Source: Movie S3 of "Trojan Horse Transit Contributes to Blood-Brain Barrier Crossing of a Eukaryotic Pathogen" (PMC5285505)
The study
The authors use cultured layers of human brain endothelial cells (hCMEC/D3) as a model blood-brain barrier, add free fungi or human phagocytes that have taken up fungi, and study whether and how each gets across.

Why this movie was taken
It is a live view of primary human blood monocytes loaded with C. neoformans, added on top of an endothelial layer. For these recordings the layer is grown on a soft collagen-coated polyacrylamide gel. Four panels show the same field: top left, red, fungi (mCherry, according to the general methods); top right, green, monocytes (DFFDA dye, according to the general methods); bottom left, transmitted light (DIC), where the endothelial layer is the unlabelled background; bottom right, merge. A yellow arrow added by the authors points out a place to watch. The methods give one image per minute; the printed clock, read as hours:minutes, runs from 00:04 to 07:58, so frames here are about 2 min apart. No scale bar.

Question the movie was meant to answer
How do loaded monocytes and the fungi in them behave on the endothelial layer over several hours?

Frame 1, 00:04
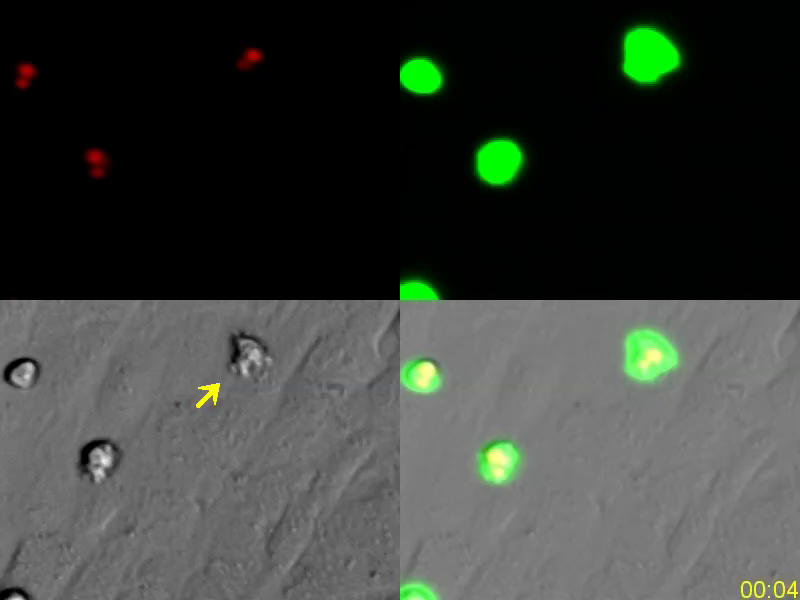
Brain endothelial cells normally seal the blood-brain barrier with tight junctions, yet blood monocytes can cross it by adhering, crawling to a permissive site and squeezing between or through those cells. *C. neoformans* survives inside phagocytes, so a loaded monocyte could act as a "Trojan horse". The experiment asks whether such monocytes still crawl and cross, and whether the fungus stays inside, divides, is expelled or passes to another cell.

At this point the monocytes appear to be on the luminal side of an apparently intact layer, whose elongated endothelial cells lie roughly parallel with no obvious gaps. Three DFFDA-labelled monocytes each carry a pair of mCherry-positive bodies within their outline, either two yeasts or a mother with its bud; overlap in this view suggests uptake but cannot exclude fungi stuck to the outside. A fourth, cut off by the field edge, shows no fungal signal in its visible part. The arrowed monocyte is broader, with a ragged, ruffled margin, so it has probably begun to adhere and probe the endothelium. The other two loaded cells are compact, with the strong DIC relief of rounded cells standing above the layer. A monocyte moving beneath the endothelium should flatten and lose that relief.

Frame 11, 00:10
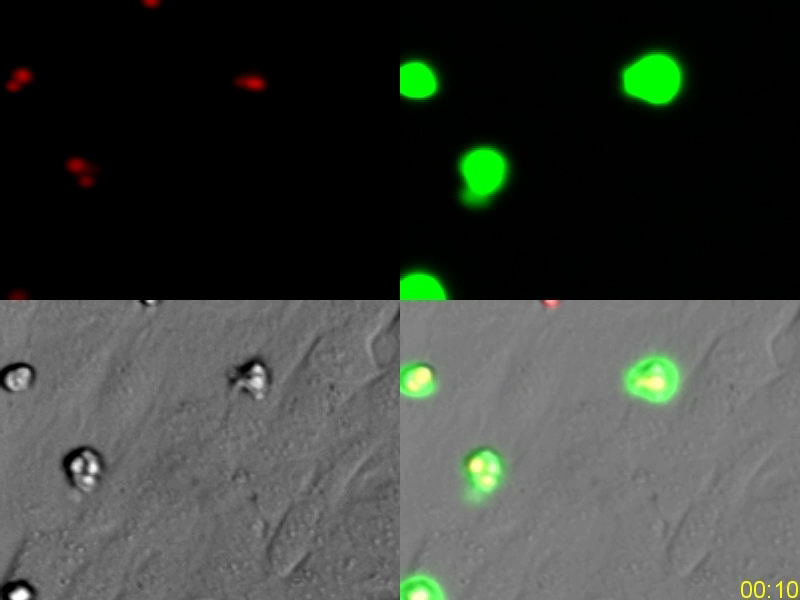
The loaded monocytes are crawling over the endothelium and changing shape, so carrying *C. neoformans* has not stopped their actin-driven motility. In six minutes the arrowed monocyte travels roughly a third of its diameter, more than the slight shift of the endothelial background. Its mCherry-positive pair goes with it and reorients, which supports uptake, though a firmly attached fungus would also be carried along.

The neighbouring loaded monocyte, compact until now, also shifts and extends a dim DFFDA-labelled lobe from one side. This is probably a thin pseudopod spreading over the endothelium, although probing below it cannot be excluded. Both cell bodies keep strong DIC relief, so neither has visibly crossed.

One correction: the fourth monocyte, at the field edge, now shows faint mCherry and probably carries fungus too. Another mCherry-positive body has entered from the opposite edge without visible DFFDA, so it may be a free yeast, but its surroundings are cut off.

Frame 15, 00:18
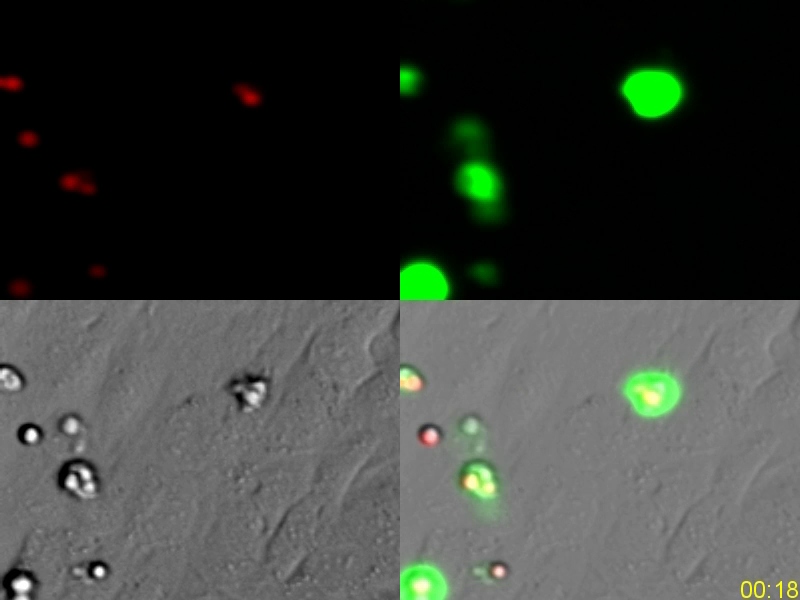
Two loaded monocytes lose DFFDA signal while keeping their mCherry-positive fungi. This is more likely fading of the dye than death of the cells: in companion recordings, loaded monocytes also fade steeply within the first hour, including one that stays intact and later crosses its layer. The cell at the side edge dims abruptly between 00:12 and 00:14, though its drift out of view adds to this; the neighbour fades gradually. The arrowed cell stays saturated, so a similar loss there would be hidden. The fading neighbour remains rounded with strong DIC relief, so it is neither visibly collapsing nor crossing. Its dim lobe could be a pseudopod or a bleb.

The arrowed monocyte keeps reshaping its ragged margin, with its fungal pair reorienting inside its outline.

Two further yeasts have come into view, each beside weakly DFFDA-positive material, probably monocyte remnants. One yeast and its companion travel several cell diameters between 00:16 and 00:18. *C. neoformans* yeasts cannot swim, so fluid probably carries them; the companion's arrival explains the second dim patch beside the fading monocyte.

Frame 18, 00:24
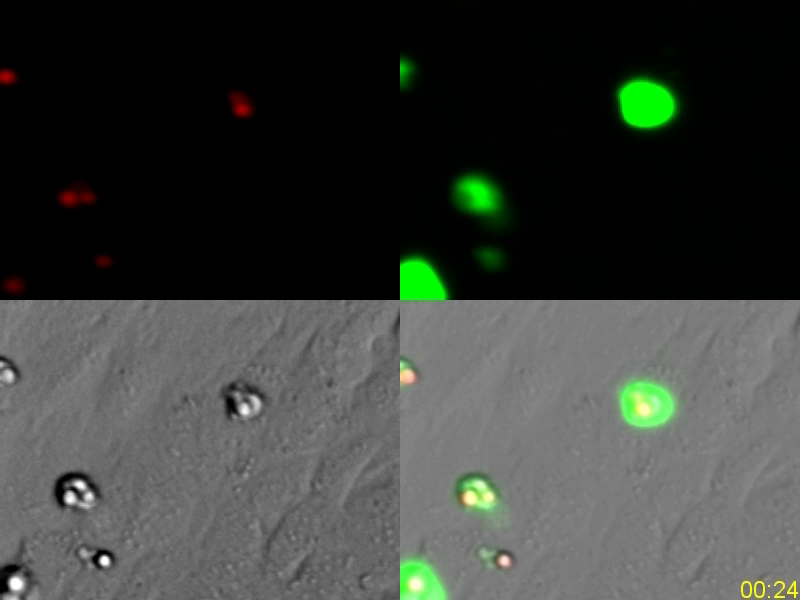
The fading monocyte still holds DFFDA and dims only slightly over these six minutes, which fits a fading dye better than a leaking membrane. It shifts by roughly a third of its diameter over the nearly stationary endothelium while its fungal pair turns. It could be crawling, or fluid could be nudging a weakly attached cell.

The arrowed monocyte moves a similar distance the same way, but it also rounds its margin and its fungal pair swings within the outline. The bright monocyte at the lower edge goes from rounded to wedge-shaped between 00:22 and 00:24, probably by reorganizing its cortical actin. Neither shows the loss of DIC relief expected of crossing.

The recently arrived yeast and its pale companion vanish together by 00:20, supporting fluid transport and showing they had not adhered firmly. The other yeast and its DFFDA-positive remnant stay together, edging toward the fading monocyte, with no visible contact yet.

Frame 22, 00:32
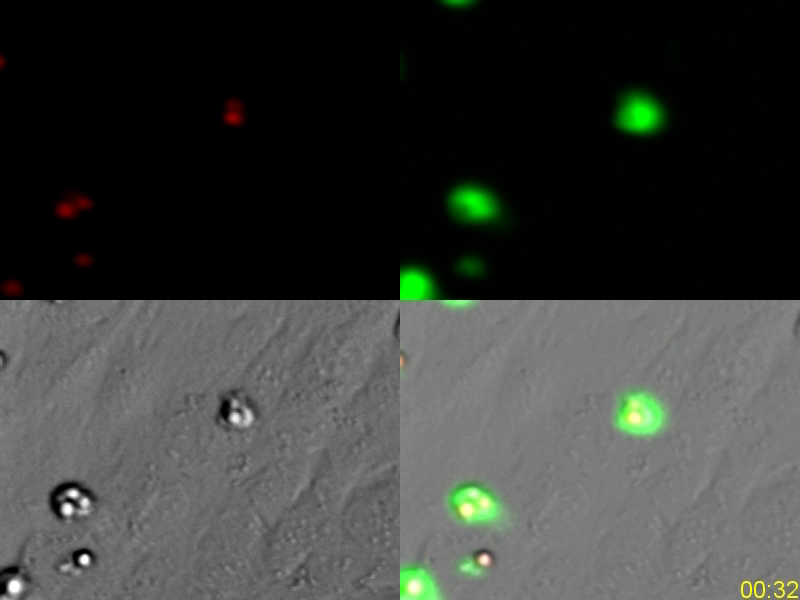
The arrowed and lower-edge monocytes now lose DFFDA signal steeply too, the arrowed cell by about half, most clearly between 00:28 and 00:30. The neighbour and the yeast-associated remnant barely change, which argues against a simple drop in focus or illumination. Gradual fading of the dye is the likelier cause: these two cells were saturated until now, so early loss was hidden, and in companion recordings loaded monocytes that stay intact also fade at different moments. Some export or leakage of dye cannot be excluded, but nothing here points to killing by *C. neoformans*.

The arrowed cell keeps its fungal pair, with no sign of expulsion. It and the neighbour shift slightly in the same direction over a stationary endothelium, which fits passive drift of loosely attached cells as well as crawling. Both keep strong DIC relief, so neither has visibly crossed.

The lone yeast and its remnant reorient and move closer to the neighbour, still without visible contact. Another DFFDA-positive monocyte enters at the upper edge; too little shows to tell whether it carries fungus.

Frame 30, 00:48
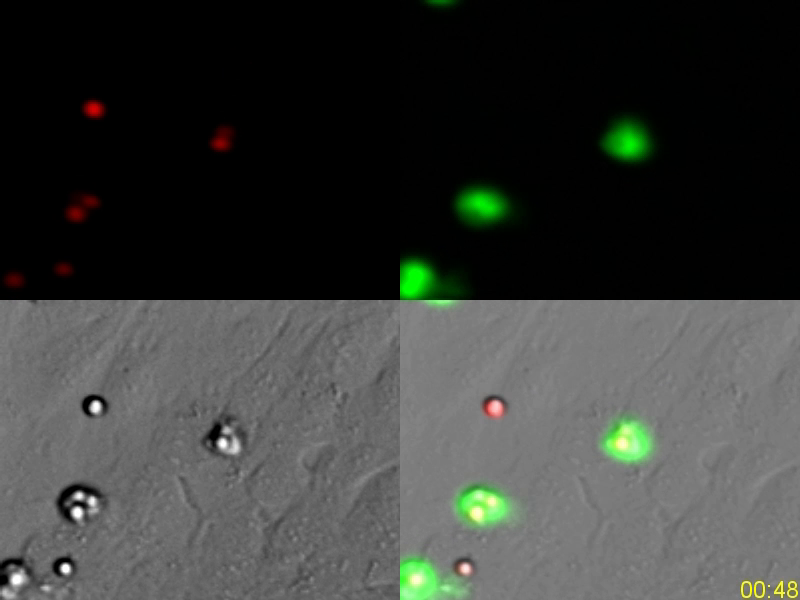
The arrowed monocyte is probably crawling actively. It advances stepwise by more than half its diameter, reshaping its margin and carrying its fungal pair, while the neighbour makes a much smaller, different movement. This weakens passive drift as an explanation, though the cell's strong DIC relief still gives no sign of crossing.

The arrowed cell's DFFDA continues to fade gradually, while its sustained movement and intact outline show a living cell; this supports fading of the dye rather than failure of the membrane.

The lone yeast and DFFDA-positive remnant approach the lower-edge monocyte, not the neighbour as I described. By 00:48, the remnant abuts that monocyte, which may be pulling it in, but the yeast remains visibly outside.

A new yeast without detectable DFFDA appears by 00:46 and travels about two monocyte diameters in two minutes, probably carried by fluid.

Endothelial borders near the arrowed cell become more distinct, perhaps from changes in cell shape or focus, without an obvious gap.

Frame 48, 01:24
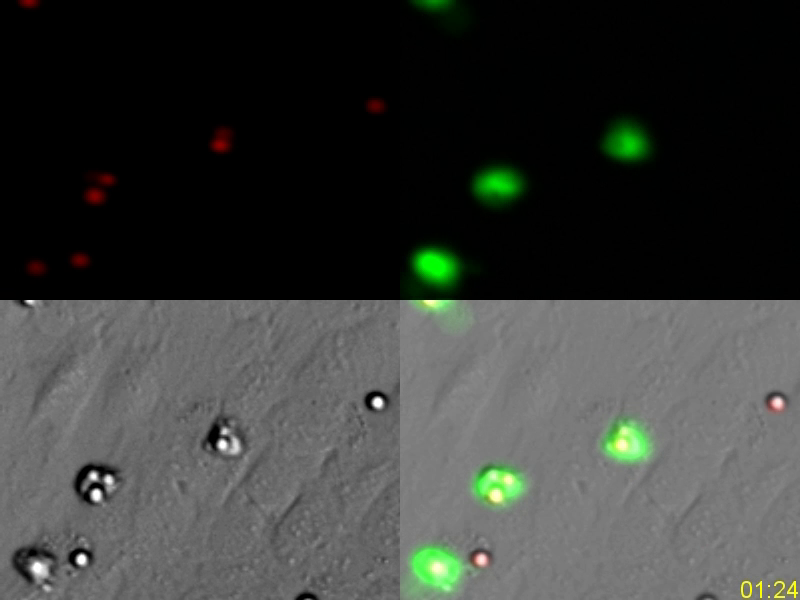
The arrowed monocyte now seems anchored. It holds its place and its wedge shape for 36 minutes, its fungal pair still within its outline, while cells around it shift. Its strong DIC relief gives no sign of crossing, although nearby endothelial borders rearrange, so the layer itself is remodelling.

The neighbour moves back slightly, then advances about half its diameter. The lower-edge monocyte nearly leaves view by 01:00 and then returns, with the external yeast making the same excursion at nearly constant spacing. Since the yeast cannot crawl, it is probably tethered to that monocyte or both are moved by fluid; this makes active crawling less certain for these cells. The remnant between them is now barely detectable, whether engulfed, bleached or out of focus.

The free yeast apparently passes close to the neighbour at 00:54 and is gone by 01:00, so it was not visibly captured.

The upper-edge monocyte re-enters with a dim lobe and mCherry overlap, so it probably carries fungus too. DFFDA declines only slowly, further favouring bleaching over lysis.

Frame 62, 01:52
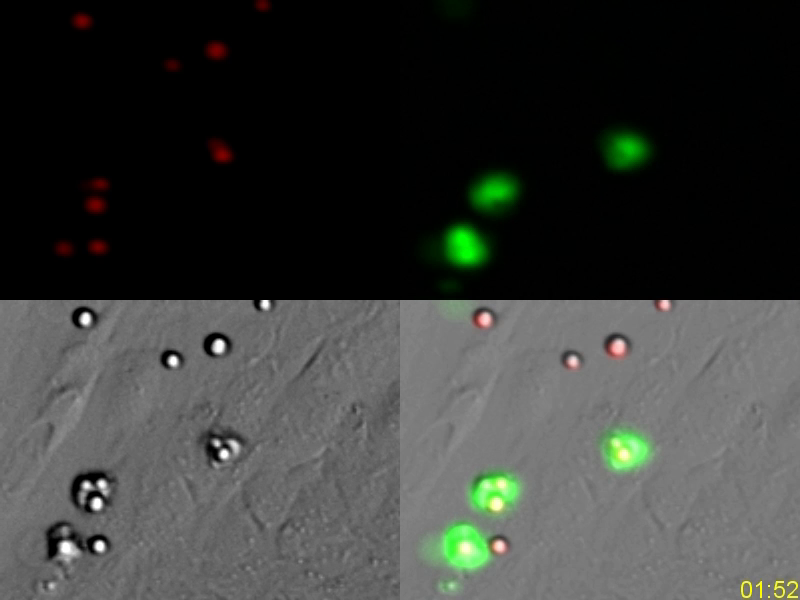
The lower-edge monocyte is probably crawling after all. It advances by most of its diameter toward the neighbour, becoming less rounded, and steadily gains on the external yeast until they almost touch. Shared drift would keep their spacing fixed, though a shortening tether could also draw them together. A small DFFDA-positive fragment stays behind it, probably the old remnant or membrane shed at its rear; the yeast is not engulfed.

The arrowed monocyte stays near its site with its fungal pair inside. Its dark DIC rim spreads more evenly around the body as its wedge shape softens, so it is rounding up slightly rather than flattening, with no sign of crossing.

Near the upper edge, endothelial borders sharpen and change shape, consistent with continued remodelling, without a clear gap.

Between 01:48 and 01:52, four yeasts appear without surrounding DFFDA, probably carried in by fluid. The upper-edge monocyte's bright body leaves view around then, so expulsion there cannot be judged.

One correction: the neighbour shows a third body with faint mCherry, so it may carry three fungi.

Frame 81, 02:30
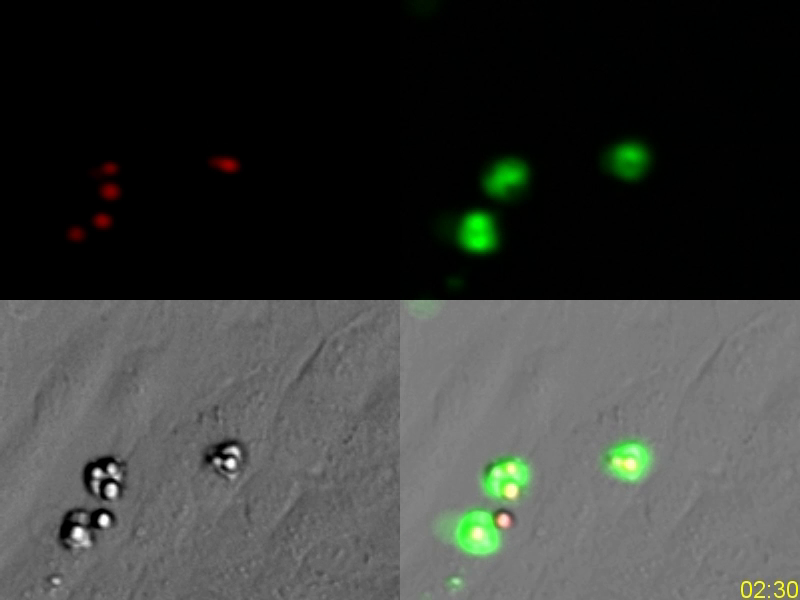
The neighbour and lower-edge monocytes are probably still crawling. Both advance by about a third of a diameter in the same direction, whereas the arrowed monocyte moves about a quarter of a diameter on a different course, which argues against one shared drift. The external yeast outpaces both cells and shifts around the lower-edge monocyte's front, mostly after 02:10, into the gap between them. It now appears to touch the lower-edge cell, so a surface attachment is likely, but it stays outside DFFDA and is not engulfed.

Two free yeasts come close to the neighbour by 02:04, then vanish by 02:10 without adding fungi to it. Contact was therefore too weak or brief for capture.

The arrowed monocyte continues to round slightly and its fungal pair swings within it. It keeps strong DIC relief, with no sign of crossing.

One correction: the sharpened upper endothelial borders fade within six minutes, so focus may explain much of the "remodelling" there.

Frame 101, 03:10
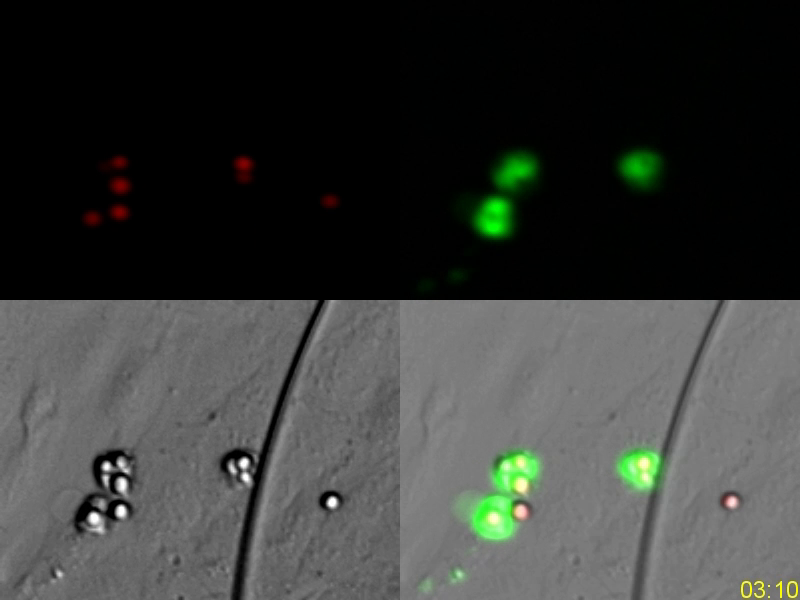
The lower-edge and neighbour monocytes now come into close contact, and the external yeast is caught beside their junction. Most of the gap closes between 02:44 and 02:50, after which the spacing holds apart from a brief squeeze around 02:52, suggesting adhesion or mutual contact rather than passing by. The yeast stays outside DFFDA, and neither cell shows uptake, expulsion or transfer.

The arrowed monocyte shifts about two-fifths of its diameter, while its fungal pair turns from side by side to nearly in line, mostly by 02:50. It probably still crawls or remodels, but between 02:50 and 02:54 all three cells jump the same way and largely recover by 02:58. The endothelium jumps with them over a shorter distance, so some of this movement is passive, from the stage, the gel or fluid. All keep strong DIC relief, with no sign of crossing.

Further free yeasts, including an unequal pair that could be a mother and bud, pass without visible capture.

By 03:10 a sharp curved line abuts the arrowed cell. Its abrupt arrival and uniform course across the field suggest a fibre, fluid boundary or gel fold, not an endothelial gap.

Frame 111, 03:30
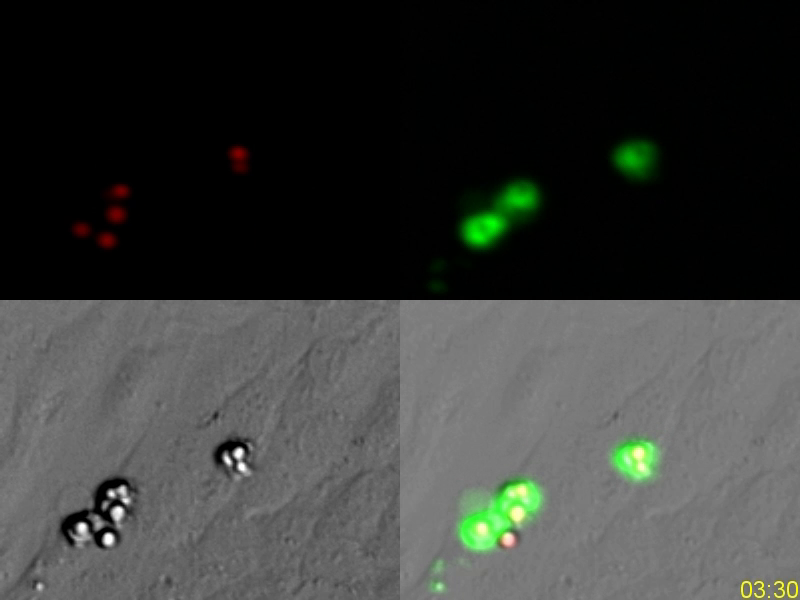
The neighbour and lower-edge monocytes now behave as one adhering cluster, with the external yeast attached. From about 03:16 the group swings steadily: the neighbour travels roughly three-fifths of its diameter around the lower-edge cell, which moves about a third, while their spacing barely changes. The yeast turns with them at constant distance, still outside DFFDA, which strengthens surface attachment over chance contact. The arrowed monocyte moves about a quarter of its diameter in a different direction over a stationary endothelium, so stage drift cannot explain this. Crawling by one or both clustered cells probably drives the turn, though fluid could pivot a loosely anchored group.

The DFFDA-positive fragments behind them reorient and shift too, perhaps tethered membrane debris.

All three cells keep strong DIC relief and their fungi, with no visible crossing, expulsion or transfer. A free yeast appears at 03:26 and is gone by 03:30, uncaptured. The dark line tilts, then disappears by 03:26, leaving the endothelium beneath continuous, so a floating fibre is likeliest.

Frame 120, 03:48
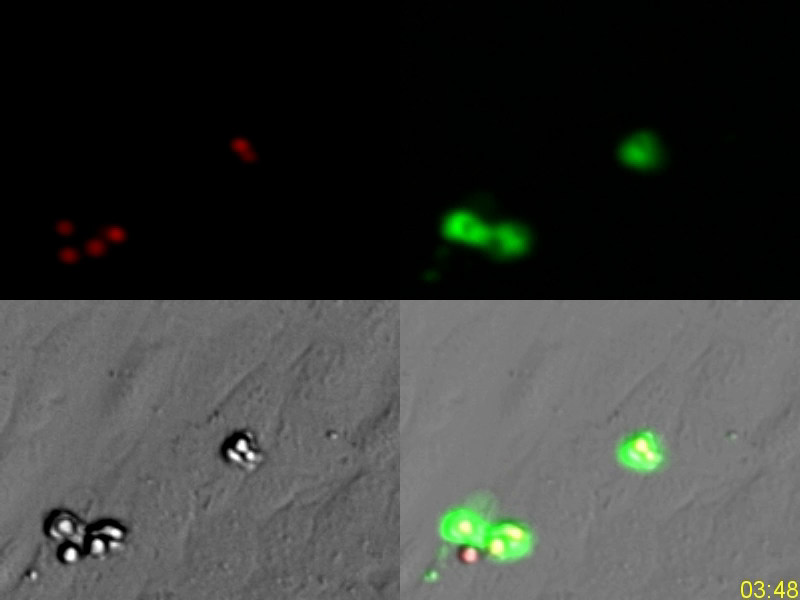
The neighbour and lower-edge monocytes are now turning almost as a single body, so contact between them must be firm while their grip on the endothelium is probably limited. The pair rotates by about 55–60°, mostly after 03:38. The external yeast sweeps round with it at constant distance, and the neighbour's dim lobe and fungal pair turn by similar amounts. A monocyte simply crawling around its partner need not carry all these along. My earlier view that crawling drives the turn is therefore less secure: fluid pivoting a loosely anchored group, or traction from one cell dragging the rest, fits as well.

The arrowed monocyte moves only about a fifth of its diameter, and its fungal pair turns the opposite way over a stationary endothelium, so the rotation is local to the cluster. DFFDA-positive debris shifts but does not swing round, so it is at most loosely tethered.

All three cells keep strong DIC relief and their fungi; the yeast remains outside. The DFFDA signals of the touching cells merge, probably through close apposition or blur, and no fungal transfer is visible.

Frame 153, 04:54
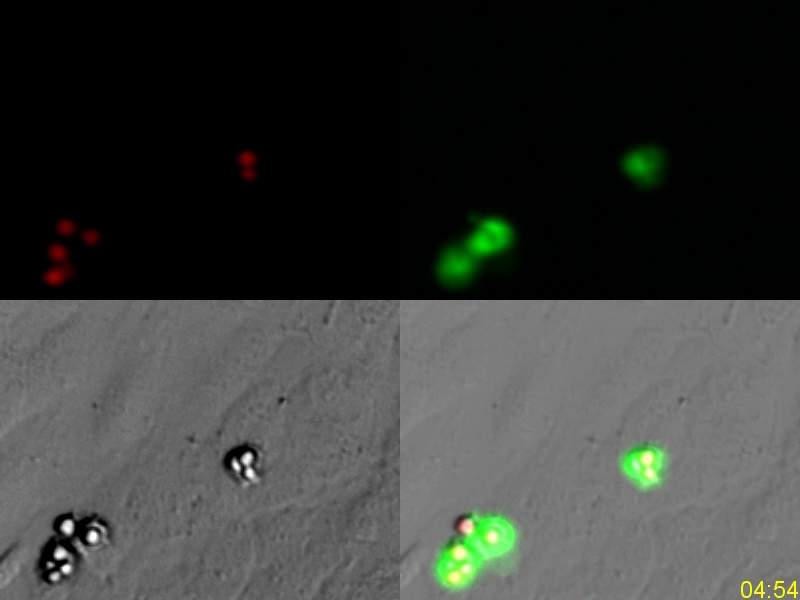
The neighbour and lower-edge monocytes go on turning as one adhering body, so their grip on each other still exceeds their grip on the endothelium. Their axis swings by roughly 130° at a fairly steady pace, in place. The external yeast stays in the notch between them throughout, and the dim lobe swings round on the far side. Sustained one-way rotation would fit traction from one cell's crawling, but steady flow around a pivoting pair remains possible.

One correction: by 04:10 a DFFDA-positive fragment lies against the external yeast and then turns with it, so at least this debris is now attached to the cluster.

The neighbour's third fungal body is clearer, probably because the cell has tilted; division cannot be claimed.

The arrowed monocyte shifts about a third of its diameter while its fungal pair turns modestly. Small marks on the endothelium shift by at least as much, so this is poor evidence of crawling. All three cells keep strong DIC relief and their fungi, with no visible crossing, expulsion or transfer.

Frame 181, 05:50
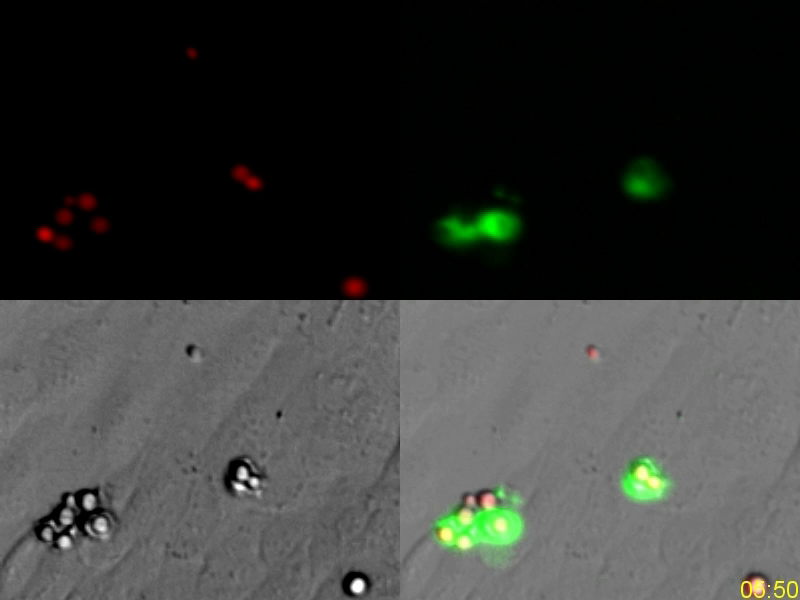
The external yeast gains a small partner, which may be a bud. A small, dim mCherry-positive body with its own DIC outline appears against it from about 05:18–05:22 and is clearer by 05:50. Because it comes into view while the cluster is still turning, a small yeast swinging out from behind or sticking there explains it equally well. No uptake is visible.

The neighbour reshapes around three now clearly separate fungi. They spread apart, and its rounded DFFDA outline becomes thin and forked, with fungi at its margins. Dye-excluding phagosomes or rearranged cytoplasm could explain this; incipient expulsion is possible, but no fungus leaves.

The cluster turns only about another 30°, nearly all by 05:22, then holds. Steady flow would have to change to explain that, so altered adhesion or traction is plausible.

The arrowed monocyte's fungal pair turns about 45°, but the cell shifts about as far as a nearby mark, so crawling is not established. Its strong DIC relief persists, with no visible crossing. Two more apparently free yeasts are present by 05:50.

